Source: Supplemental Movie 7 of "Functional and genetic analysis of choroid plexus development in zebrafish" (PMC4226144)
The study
The authors made a zebrafish enhancer trap line, Et(cp:EGFP)sj2, with EGFP in the choroid plexus epithelium, used it to study this tissue in live larvae, and ran an ENU mutagenesis screen in it, scoring GFP expression and pattern.

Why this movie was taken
To compare choroid plexus development in wild-type larvae and lines from the screen. This one shows a larva of the recessive line cp27.5. Green is EGFP, which marks choroid plexus epithelial cells. It is a single-panel dorsal view of the head by live confocal microscopy (20× objective), each frame made from a z-stack with 4 µm steps. Imaging began at 54 h post-fertilization, with a stack every 30 min for 48 h. No readable clock or scale value is visible in the frames supplied.

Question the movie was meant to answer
How do the brightness, position and arrangement of the GFP-positive cells behave over time in this larva?

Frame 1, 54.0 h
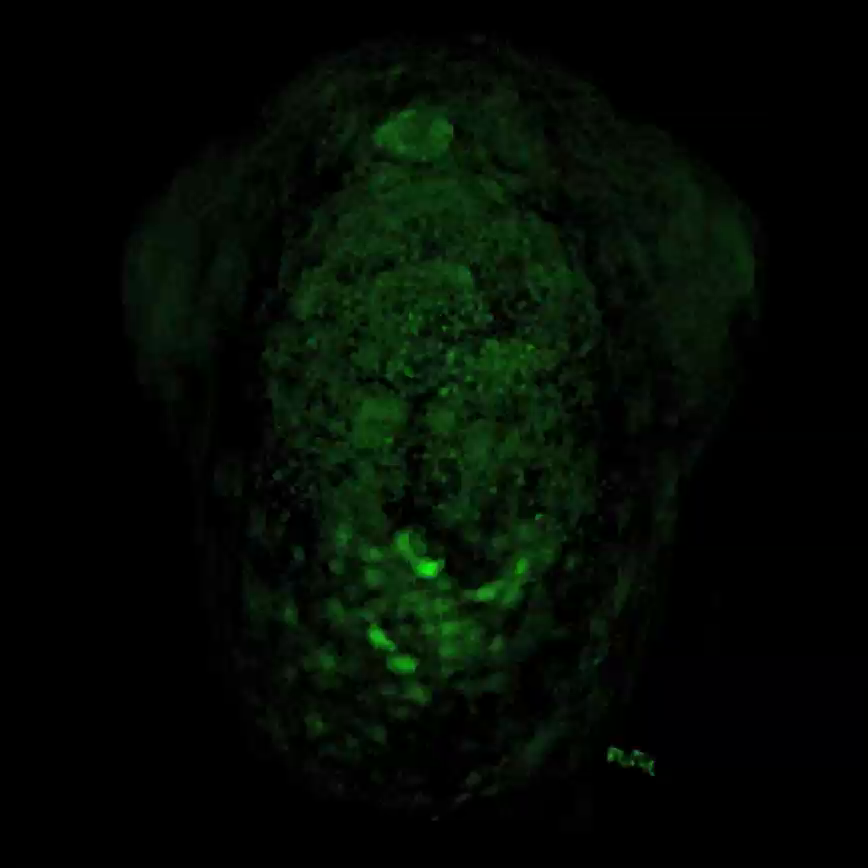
The choroid plexus is an epithelium that grows from the thin roof of the brain ventricles, lies over a bed of capillaries, secretes cerebrospinal fluid and forms the blood-CSF barrier. In zebrafish one plexus forms over the diencephalon and another over the hindbrain's fourth ventricle. Earlier work in normal larvae indicates that the hindbrain plexus arises from scattered roof cells that gather toward the dorsal midline into a compact cluster (PMC2528000). In this line, an enhancer near the insertion drives EGFP in the epithelial cells, so brightness reports reporter expression and accumulation rather than secretion. The experiment asks whether these cells in a cp27.5 larva switch on, hold and arrange themselves properly.

At 54 h the hindbrain epithelium is not yet a single plexus. Only a few cells express strongly: two adjoining cells within about a cell width of the dorsal midline, a dimmer curved row lateral to them on one side, and two more cells farther back, just off the midline on the other side. Many weakly labelled cells lie between and behind them, perhaps roof cells starting expression, though background or skin signal could contribute. Between the eyes, a moderately labelled oval against the front of the midbrain is probably the pineal: in wild-type larvae of this line the pineal lies there and the diencephalic plexus lights up in front of it. Wild-type roof cells are just as scattered at 54 h, so scatter alone is not a defect here.

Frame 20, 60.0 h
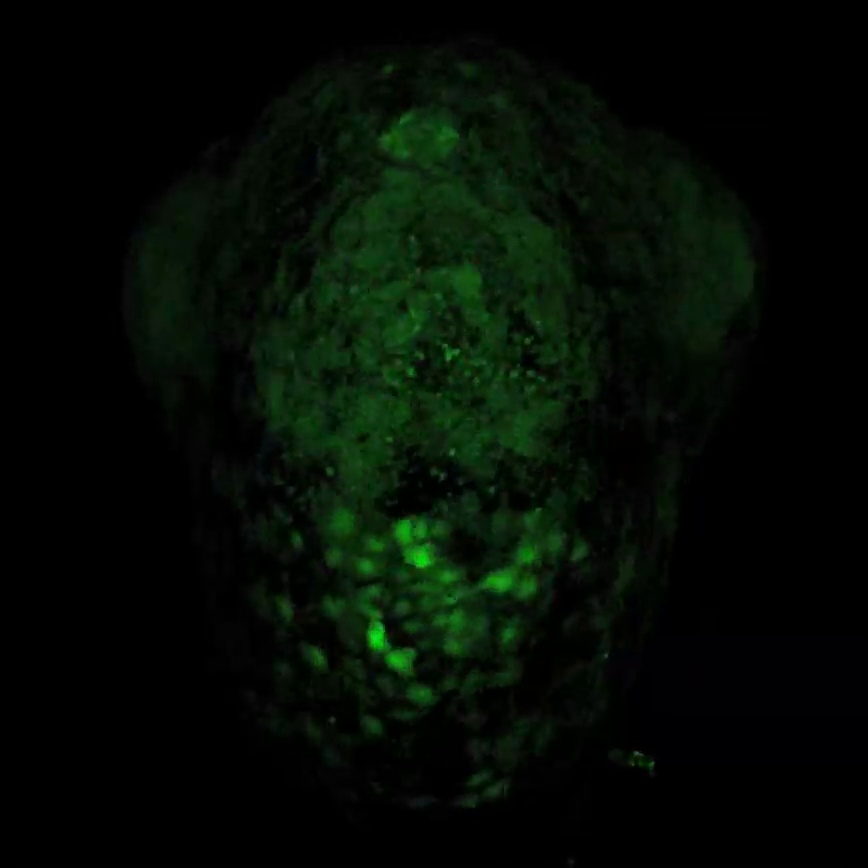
The hindbrain cells are building up reporter without yet gathering into a plexus. EGFP is stable, so continued enhancer activity makes it accumulate: the forward cell of the front pair and the forward cell of the rear pair brighten by about a quarter, and many faint cells around them become distinct, while the strongest front cell gains nothing. This makes diffuse background a weaker explanation for those cells, though some could still be skin rather than roof epithelium.

The strong cells change shape more than place. The rear pair goes from elongated to plumper, and the front pair becomes a tight group with a third, dimmer cell beside it. The curved row to one side resolves into separate cells, one tapering toward the midline, perhaps a protrusion or a stretched contact. Yet the gap between that row and the front group does not close; small shifts could reflect head growth. In normal larvae these cells are known to converge medially (PMC2528000). One wild-type larva of this study has already narrowed its labelled field by about a third at 60 h, but another is still scattered, so little convergence by this age could be delay or ordinary variation in timing.

The forebrain patch keeps its place and its brightness, so brightening is not general.

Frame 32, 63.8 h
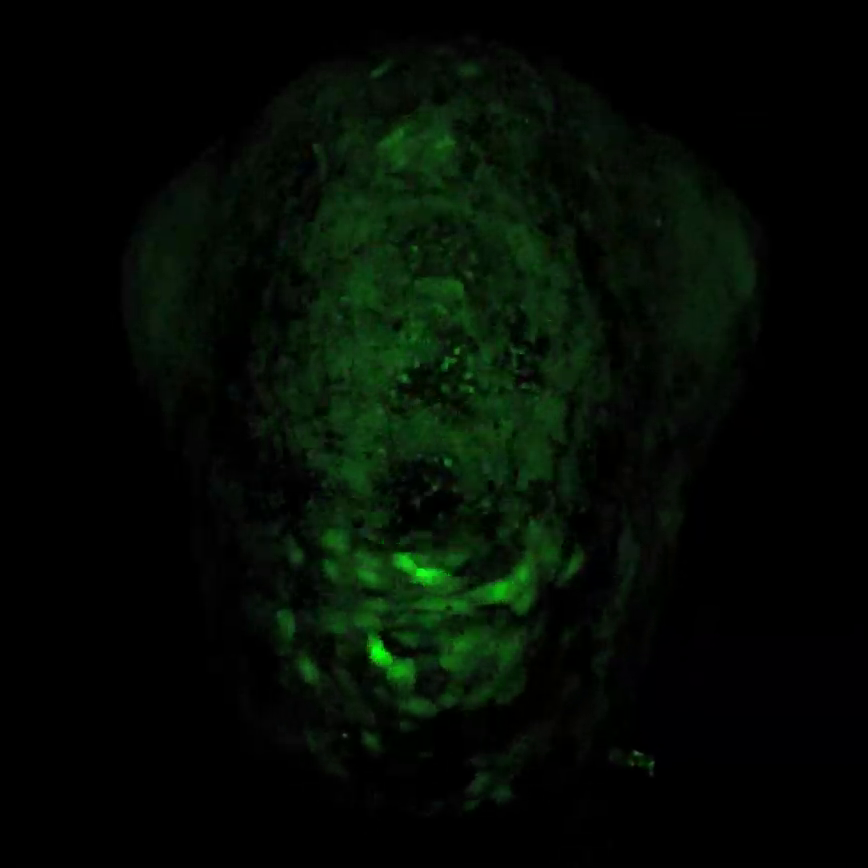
The labelled hindbrain cells change from rounded to stretched, and the roof looks like a continuous sheet under lateral tension. Shapes hold until about 62 h. The front group then flattens into a narrow oblique band, while the curved row beside it lengthens its taper toward the midline and fainter cells between them align crosswise. Farther out to one side, cells lengthen along the head instead, so the pattern curves around the rear hindbrain. A slower-developing wild-type larva of this line also has many crosswise-stretched roof cells at about 64 h, so stretching can be a normal stage and need not mean that condensation has failed.

The gap between the front group and the row narrows because the cells stretch; the body of the row's innermost cell does not move inward. An expanding ventricle could stretch the thin roof this way, as could contractile pulling between cells. However, the hindbrain cells also shift slightly tailward, so a change in head posture may explain part of it. The front group's upper cell is no longer distinct, perhaps flattened or hidden by pigment rather than lost. The brightest cells retain strong reporter signal, and the forebrain patch holds its level.

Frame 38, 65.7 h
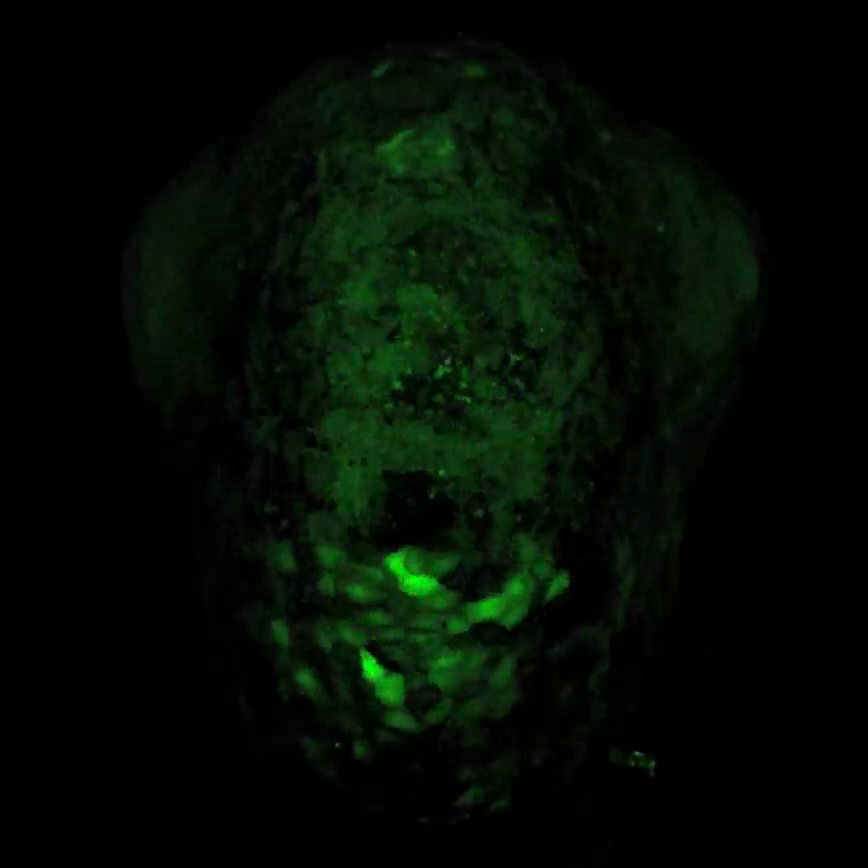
The hindbrain roof cells lose most of their crosswise stretch and look like plump, separate epithelial cells again, with no gathering at the midline. The front group thickens into two joined cells by about 64.1 h and then largely keeps that form. Its upper cell is clear again, so it had not been lost. The opposite row's long medial taper shortens into a chain of blunter cells, reopening the narrowed gap. Such a quick reversal weakens my earlier reading of sustained lateral tension: a passing change in ventricle pressure or roof contraction could explain it, but so could head tilt.

The slower change is at the rear, where the upper bright cell tapers to a point while its partner becomes fuller and brighter, consistent with continued reporter accumulation. A rounded dark space beside them becomes clearer; it could be an unlabelled cell, pigment or a gap in the roof. The strong cells keep their EGFP and their neighbours, so arrangement, rather than expression, is what has not advanced.

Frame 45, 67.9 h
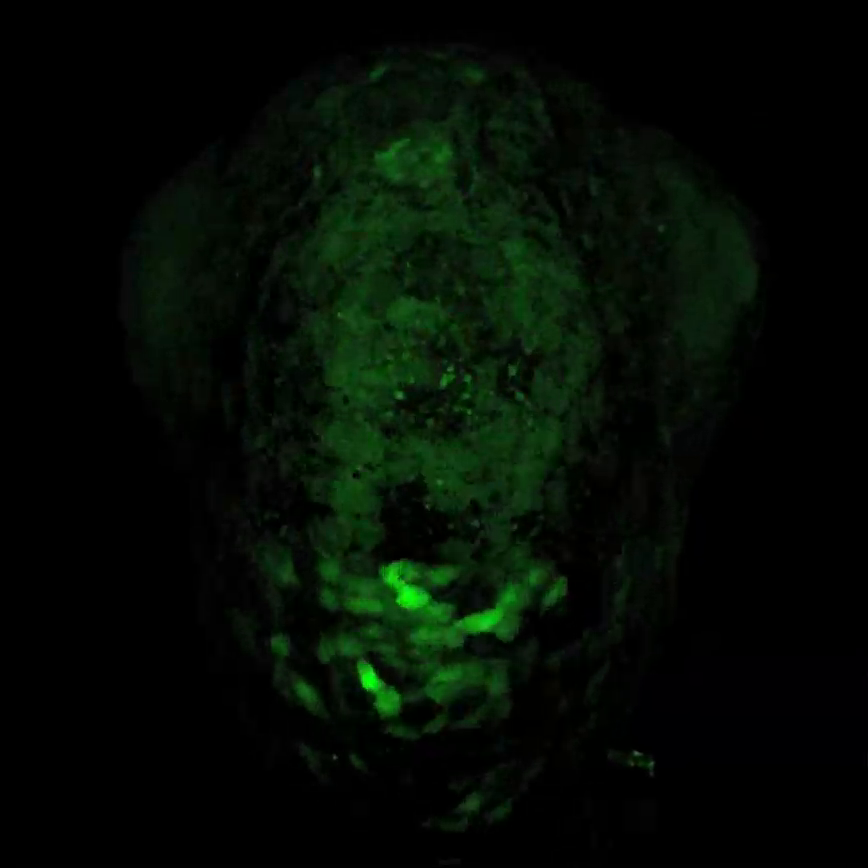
The hindbrain cells become more sharply individual while keeping the same neighbours, so the epithelium is still not condensing into a midline plexus. The two bright cells of the front group draw in where they meet, giving two rounded bodies joined by a narrow waist. No new cell appears, so this is reshaping rather than division. In the row lateral to them, the innermost cell brightens against its neighbours and again tapers inward, slightly narrowing the gap without an obvious shift of its body. This could be reporter accumulation with a modest medial extension, although cell thickness and depth also affect brightness.

The rear pair's upper cell becomes blunter and fuller, making its earlier point a temporary shape. Behind it, labelled cells now outline more than one dark space, probably unlabelled cells or gaps in the roof.

A tailward shift, largest at about 66.3-66.6 h, carries the front and rear groups together, suggesting head growth or tilt rather than migration. Strong expression alongside poor gathering persists. By this age one wild-type larva has halved the width of its labelled field while this one has barely narrowed, but the second wild-type larva is still broad, so delay remains possible.

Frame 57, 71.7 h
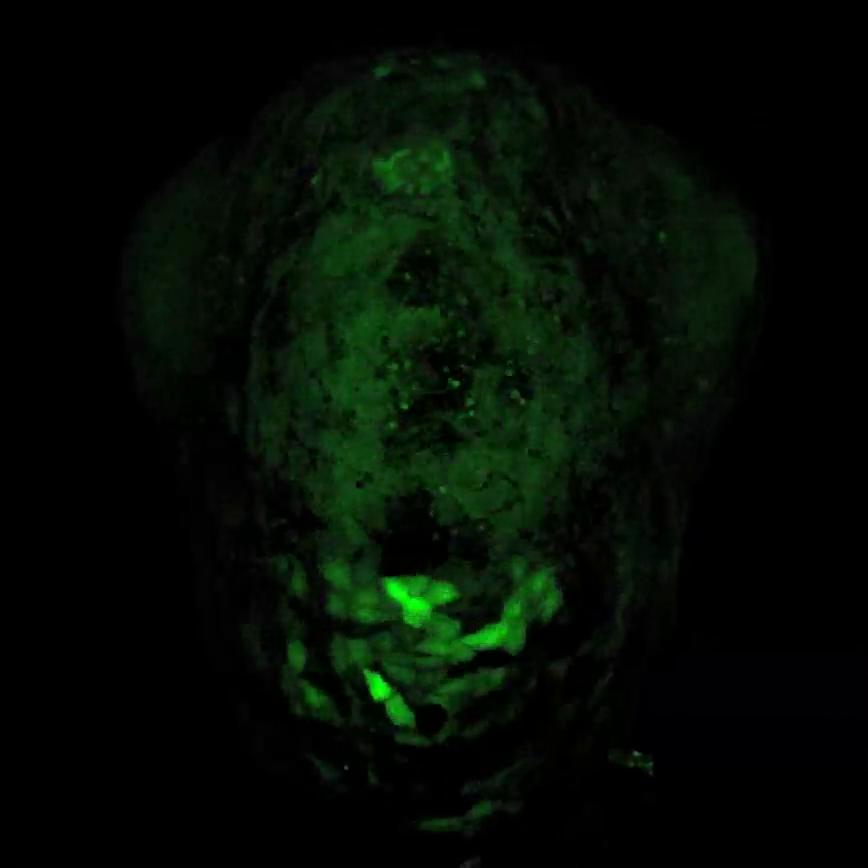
The hindbrain roof cells strengthen as neighbours in place, so the epithelium grows brighter without condensing at the midline. In the front group, which lies close to the midline, the faint third cell brightens from about 69.2 h and stays bright, and the waist between the two strong cells fills in, leaving a compact wedge of three. The third cell was already there, so this is probably reporter accumulation or thickening, not division or arrival. In the row lateral to them, the innermost cell thins briefly at 69.2 h, recovers by 69.8 h, then forms a more continuous, brighter band with its lateral neighbours, but its inner tip does not advance.

The rear pair elongates and the lower cell brightens. The dark space beside it becomes sharply round, while the labelled cells beyond dim and flatten into crosswise strips. Roof stretching could do this, as could altered depth or spreading pigment.

The diencephalic plexus is the larger absence. In both wild-type larvae of this study it is a bright midline spot in front of the pineal by about 72 h. Here the forebrain patch brightens only by about a tenth and keeps the position and ring-like look of the pineal, with no bright spot ahead of it, although a plexus outside the imaged depth would be missed.

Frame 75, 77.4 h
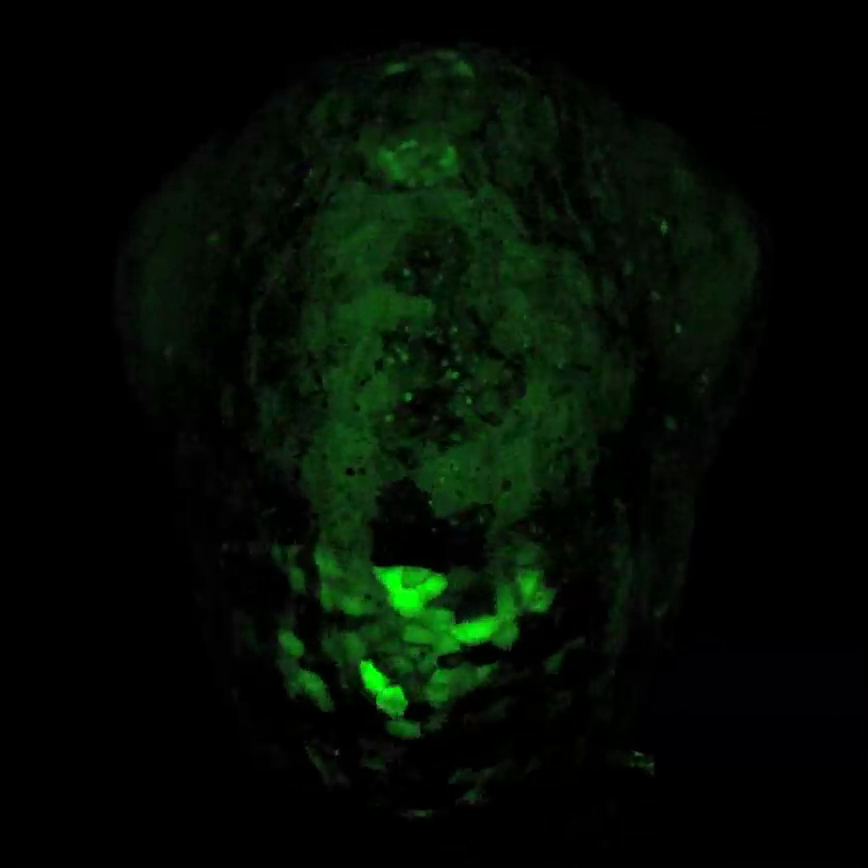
The hindbrain roof cells are forming a more continuous epithelial band, the clearest step toward order so far, though still not a compact midline plexus. From about 73.6 h, the dim cells between the front group and the opposite row become plumper and brighter, bridging the two sides. They were already present, so this is probably reporter accumulation plus a loss of crosswise flattening, rather than new cells arriving. The opposite innermost cell also sits slightly nearer the front group, consistent with limited medial convergence, although the labelled cells also drift forward together, so tilt may contribute.

The front three cells pack into a wedge with a straight forward edge, perhaps where the roof meets unlabelled tissue. In the rear pair, the lower cell rounds up by about 75.5 h, and a small cell behind it becomes distinct. The round dark space beside them loses its outline and the farthest strips fade, so pigment or changing depth now seems likelier there than a fixed gap in the roof.

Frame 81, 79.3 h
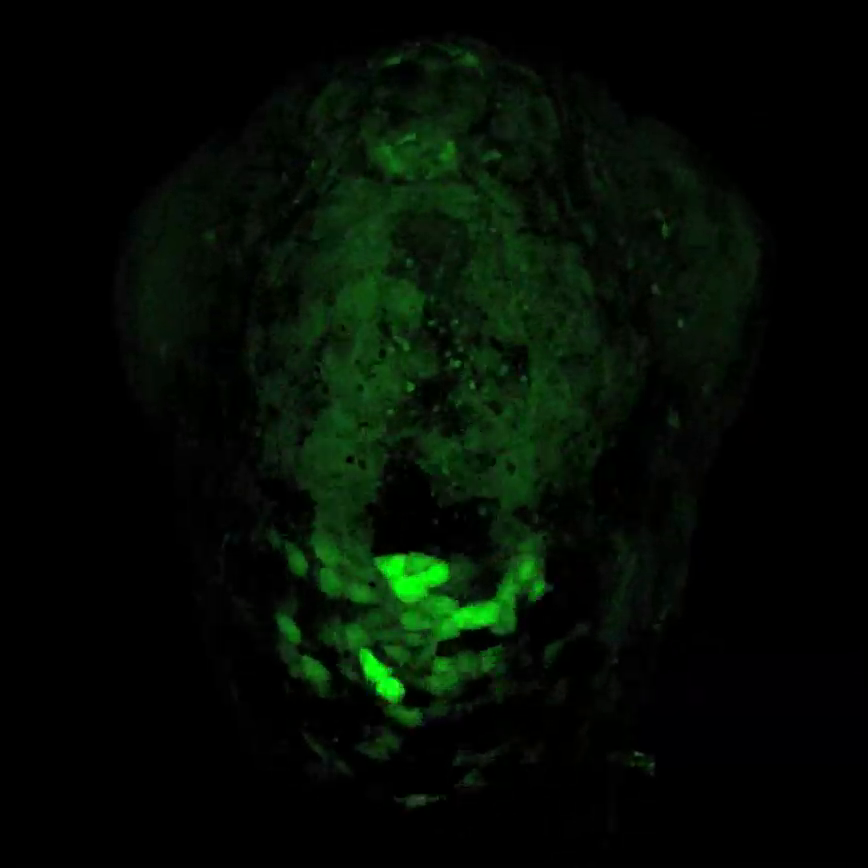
The hindbrain roof cells keep consolidating their reporter-positive band without condensing further toward the midline. Across from the front group, the innermost cell and its lateral neighbour now form a broad, nearly continuous strip. In the rear pair, the lower cell brightens from about 78.3 h until it nearly matches its partner, and the border between them blurs. This fits EGFP accumulating in cells that were already present, although their thickness or depth could also have changed, and the brightest cells now reach the top of the display range, which by itself hides borders.

Most of the positional change comes late. Between 78.9 and 79.3 h the front group, band and rear pair move forward together, keeping almost the same spacing. The forebrain patch also shifts forward, but less. A shared shift is movement of the whole hindbrain rather than cell migration. A wild-type larva also carries its plexus forward relative to the forebrain over these hours, so normal change in head shape probably contributes as well as any tilt. The same movement could explain why the front wedge's straight edge now bows forward and why cells behind the band look plumper, so neither is good evidence of remodelling. Strong expression still runs ahead of compact arrangement.

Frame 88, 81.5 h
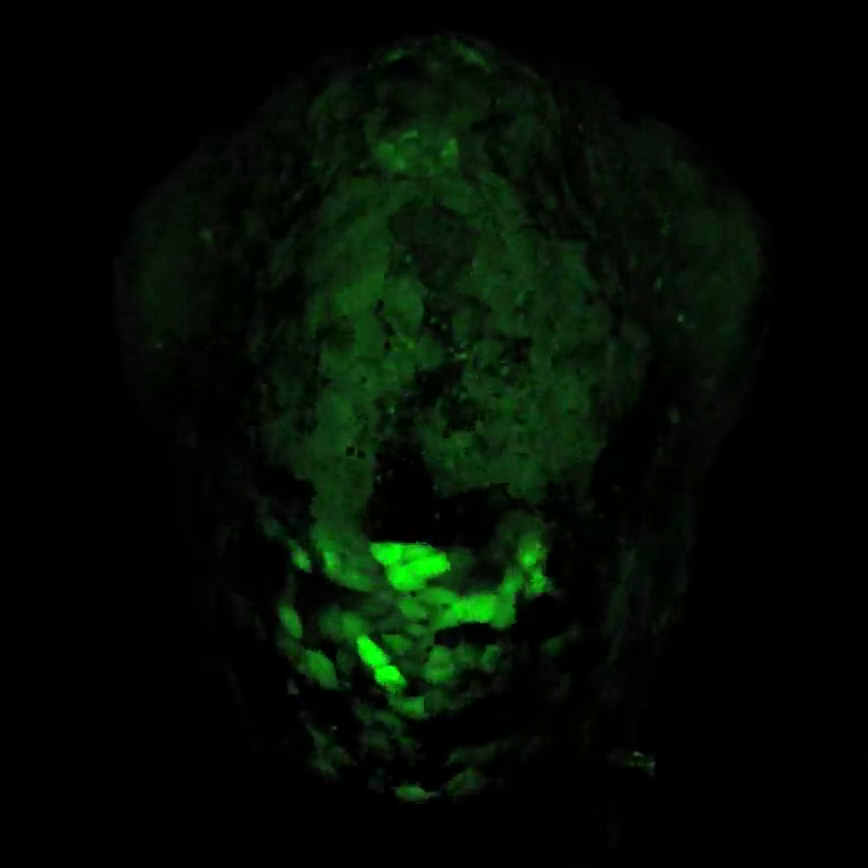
The hindbrain roof cells hold their reporter and their neighbours but still do not condense, so this interval adds reshaping rather than assembly. The three front cells become separately visible again within their wedge, now lying obliquely side by side. In the rear pair, a narrow waist returns by 80.5 h and both cells are slimmer by 81.5 h, so the blurred border noted earlier did not mark a lasting change in their contact. No cell appears or disappears in either group.

Beside the front group, weakly labelled lateral cells lengthen into an oblique strip, while a dark gap widens behind the opposite band. Local roof stretching could explain both, but so could altered depth or pigment. The front group, band and rear pair again move forward with nearly unchanged spacing, while the forebrain patch dims and barely moves. This fits the hindbrain moving forward within a reshaping or tilting head better than convergence, because labelled cells on the two flanks keep the same distance from each other.

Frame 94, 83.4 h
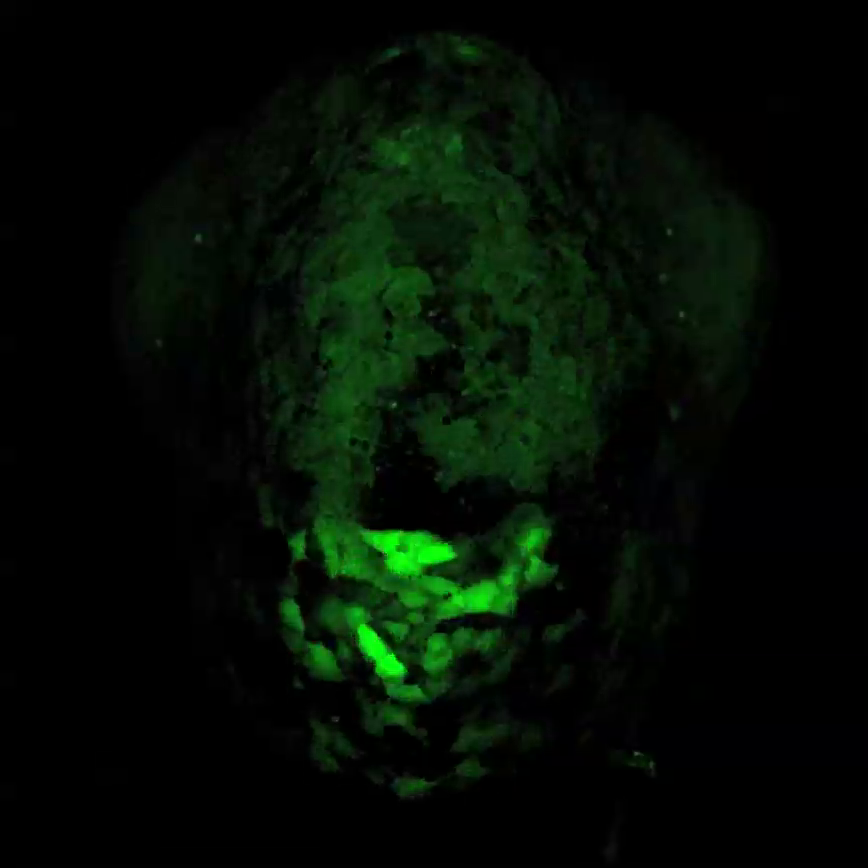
The hindbrain roof cells are knitting into a more continuous band from side to side, but the labelled area remains broad rather than condensing into a midline plexus. By 82.4 h the weakly labelled cells between the front group and the opposite band are plumper and brighter, and the band's inner end tapers to meet them. Longer cell contacts could explain this, probably with some reporter accumulation, since no new cell clearly arrives. By 83.4 h the lateral strip also abuts the front group, whose three cells blur into a broad wedge.

The rear pair again looks like one spindle. Its waist has come and gone before, so changing shape or overlap is likelier than fusion, and signal at the top of the display range can hide a border. The dark gap behind the opposite band narrows, arguing against a lasting opening.

The hindbrain groups move forward together again, in steps from one stack to the next, while the distance between labelled cells on the two flanks stays constant. That is movement of the whole hindbrain, not convergence. A wild-type larva has by now drawn its cells into a cluster about half as wide as its field at 54 h, so the broad field here is becoming unusual, although the other wild-type larva still has a broad sheet, more densely packed than this one.

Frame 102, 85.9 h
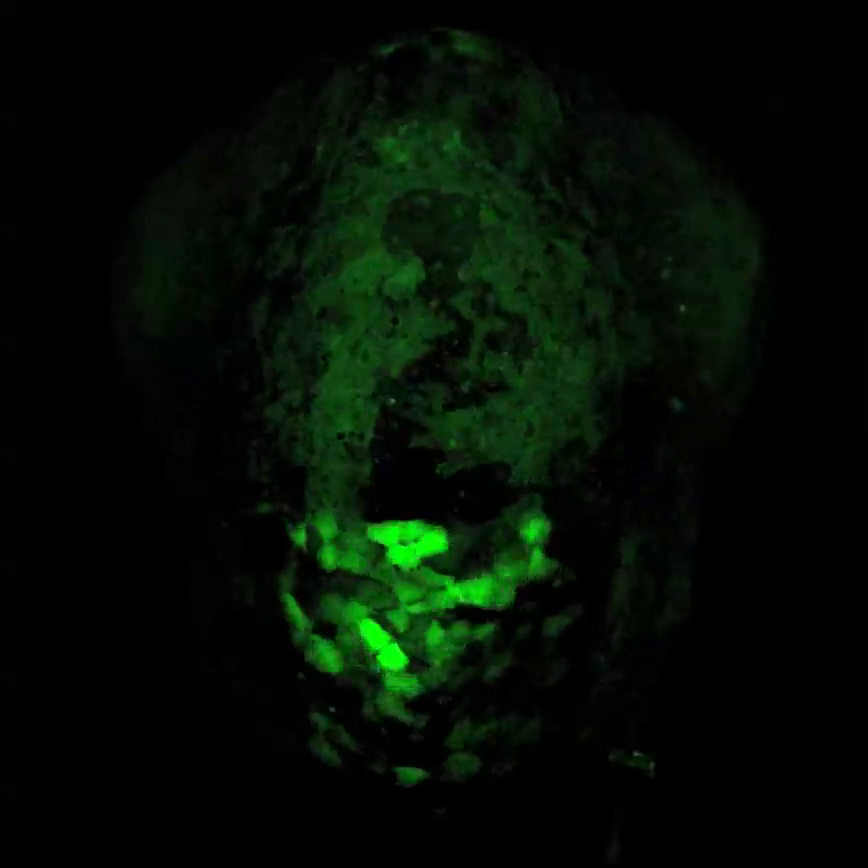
The hindbrain roof cells round up and separate visually again without gathering at the midline, so the more continuous band I described at 83.4 h was at least partly a passing shape. The front group's long medial point retracts from about 84.3 h, leaving a compact three-cell cluster that is narrower across the head. Beside it, the lateral strip breaks into rounded cells, and the opposite band thins and becomes beaded by 85.9 h, although weaker cells still bridge the two sides. Lower roof tension could allow this rounding, as could altered cell contraction; depth may also contribute.

In the rear pair, the waist returns by 84.6 h and a clear border divides the cells by 85.9 h, confirming two cells rather than fusion. The cell just behind them brightens, perhaps through reporter accumulation or thickening.

The groups drift slightly forward together, so convergence remains unproven. The strongest cells keep EGFP and their neighbours; compact arrangement is still what is missing.

